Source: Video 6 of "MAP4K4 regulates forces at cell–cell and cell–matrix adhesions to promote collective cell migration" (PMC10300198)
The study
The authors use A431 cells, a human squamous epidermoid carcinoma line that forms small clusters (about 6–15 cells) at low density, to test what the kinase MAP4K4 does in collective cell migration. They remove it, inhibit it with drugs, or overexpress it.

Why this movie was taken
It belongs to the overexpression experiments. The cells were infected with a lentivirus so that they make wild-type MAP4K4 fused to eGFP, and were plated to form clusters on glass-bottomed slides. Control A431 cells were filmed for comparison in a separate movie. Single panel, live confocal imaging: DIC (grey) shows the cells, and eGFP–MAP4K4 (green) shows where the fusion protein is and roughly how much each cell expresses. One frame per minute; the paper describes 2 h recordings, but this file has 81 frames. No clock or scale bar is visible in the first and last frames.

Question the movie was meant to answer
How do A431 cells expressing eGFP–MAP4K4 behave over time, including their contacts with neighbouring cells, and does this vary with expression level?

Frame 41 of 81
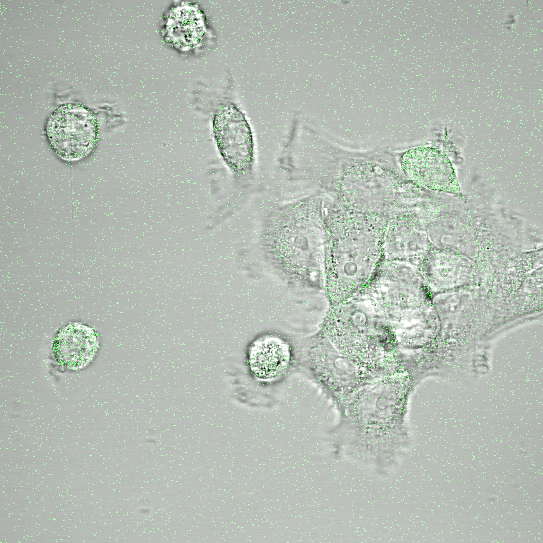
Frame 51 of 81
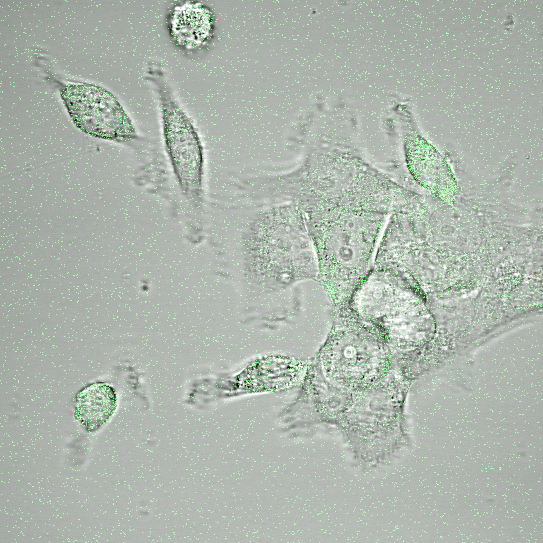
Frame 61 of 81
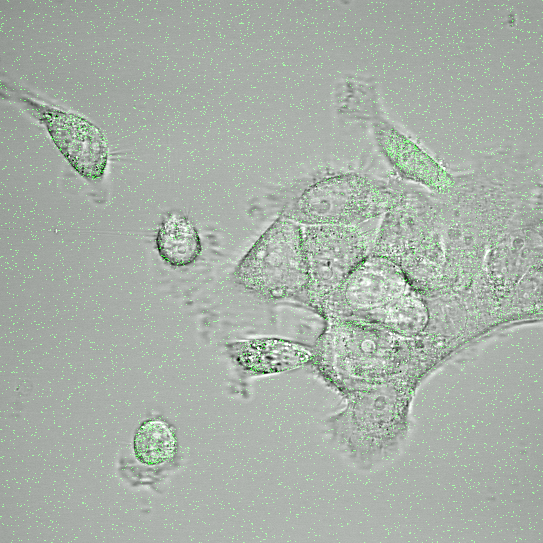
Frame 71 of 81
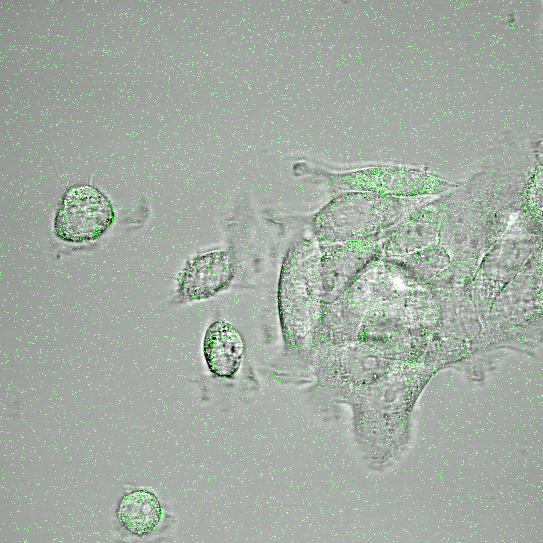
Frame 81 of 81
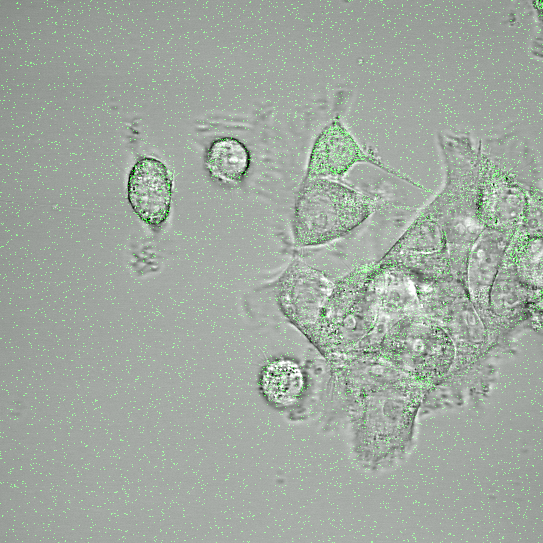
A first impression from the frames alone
A faint cluster cell leaves its old neighbours while still joined to a newly arrived high-expressing cell. Seen: the brightest cell changes from touching end-on by a tapered rear (about 41-62) to lying side by side with the upper cell (65-71). A few minutes later, from about 74, the upper cell opens away from its inner neighbours and moves off still touching the bright cell. Its newer contact therefore outlasts its older ones. Inference: a high expresser might dislodge a low expresser by pulling on it or by altering its junctions, a non-cell-autonomous effect that a per-cell expression analysis would miss. Alternatively, the upper cell crawled out and the bright cell was only adjacent. The bright line along part of their shared border suggests that this contact is also incomplete.

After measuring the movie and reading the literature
Dim cell peels off its cluster beside bright cell
In one event, a dim cancer cell partly peels off its cluster while touching a much brighter MAP4K4-overexpressing cell that moves first, but its border with old neighbours had already opened once before the bright cell arrived, and nothing here tests whether the bright cell caused it to go.

Untested first: whether the bright cell causes the departure. There are no force, junction-cutting or wild-type mosaic data in these files, and the event is one pair in one movie.

What is seen. A dim cell at the top of the cluster comes flank to flank with the field's brightest eGFP-MAP4K4 cell at about frames 67-69. Glass opens beneath it from 71-74 and both cells stand off the cluster by 81. The bright cell's signal is several-fold higher; the upper cell's is barely above glass. Drift does not explain it.

Against a causal reading: the upper cell's border was already gaping at frames 4-22, with the bright cell clear of the cluster, then resealed. It gaped again at 58-66, before flank contact though not before end contact. The gap nearly closed as the flanks met. Other borders away from the bright cell gape too. The departure is incomplete: strands and fibres still hold both cells, and the pair's border shortens. 'Outlasts' is not established, because the flank contact is only 12-14 minutes old at the end; another bright cell's contact broke after about that time.

For a causal reading: from 74 the bright cell moves first, by 17 px at frame 77 against 4 px for the upper nucleus, which then follows at nearly constant spacing. Of roughly four to five dim edge cells, counted by eye, only the flanked one came off. Yet of two dim cluster cells touching the bright cell, one stayed.

I infer, at about 55%, an edge cell crawling out of a loose cluster next to a motile neighbour; leading or pulling stays at about 27%.

Repeats: 0 of 4 other movies. In Video 5 an arriving cell leaves alone; in control Video 4 it stays; a granular cell in this movie leaves alone. None is as bright (Video 4 has no fusion), so these are weak controls. Videos 2 and 3 show high expressers losing contacts.

The paper prints the final frame in Fig 6B, unmarked, and calls contacts very dynamic. Its assay counts only cells free of all neighbours, so paired departures would be missed. Fig 5 and Fig S6 place the fusion at junctions and retraction fibres, without neighbour analysis. Twist1-positive cells stretching attached negative cells are already published; what is left as new here is one unfinished case with another driver.

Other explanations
(a) The bright cell pulls or leads the upper cell out, about 27%. For: it moves first, spacing constant, 1 of 1 flanked dim cell came off against 0 of about 3-4 unflanked. Against: border already loose, upper cell protrudes itself, pair border shortens; the dim cell at the bright cell's other end (upper right, tethered) was not carried off, so 1 of 2 touched cells left. No force measured.

(b) The bright cell weakens the dim cell's other junctions, about 8%. For: reopening at 71-72 follows flank contact. Against: same border opened earlier without it; gap narrowed at 69-70 as contact formed; in V2, V3 and Fig 5A the fusion sits at the expresser's own contacts.

(c) The cluster retracts and leaves the pair behind, about 10%. For: cluster edge straightens; inner nucleus moves 9 px the other way. Against: pair moves 23-62 px.

(d) Drift, focus or splice artefact, near 0%.

(e) Low-level MAP4K4 in the upper cell itself loosens it. Not separable from the main explanation: its signal is barely above glass.

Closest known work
PMC5051642 (opened in passages), nearest: in mosaic mammary organoids, Twist1-negative cells stay attached to, and are stretched outward by, protrusive Twist1-positive cells. Same: a non-expresser held to a motile expresser. Differs: Twist1, 3D, seen consistently. Left as new: only the kinase, the 2D A431 setting and the partial exit from the cluster, in one event.

PMC10300198 (opened, source): same cells and construct; dynamic contacts and detachment of high expressers; no dim-with-bright departure described.

PMC6718686 (opened in passages): depleting Misshapen, which the source lab treats as the fly counterpart, stops border cell clusters detaching. Loss of function; no neighbour mosaic found in the passages.

PMC5472791 (abstract only): EMT cells promote metastasis of non-EMT cells by a paracrine route.

PMC6110746 (abstract only): followers pull on future leaders in sheets.

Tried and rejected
- Speck tracking at an assumed position failed (scores about 0.2); repeated on a real speck, worked (0.83-1).
- Nucleus template tracking scored low; used only for 74-81, checked by eye. The 2-3 min lead therefore rests on a noisy track, and compares a whole-cell centroid with a nucleus.
- Green centroid loses area at 70-71; x there not trusted.
- Small-circle expression ratio gave negative upper-cell values; rejected, fold change stated loosely.
- Local-texture gap map could not resolve thin gaps before 74; onset is by eye.
- Junctional GFP at the pair border not measurable: clipped, speckled display.
- Bright-cell contacts elsewhere: 1 of 1 isolated-pair contact followed (about frames 22-33) broke after ~12 min.
- My first draft said the early gap preceded the bright cell through frame 34; narrowed to 4-22, where it is plainly clear of the cluster.

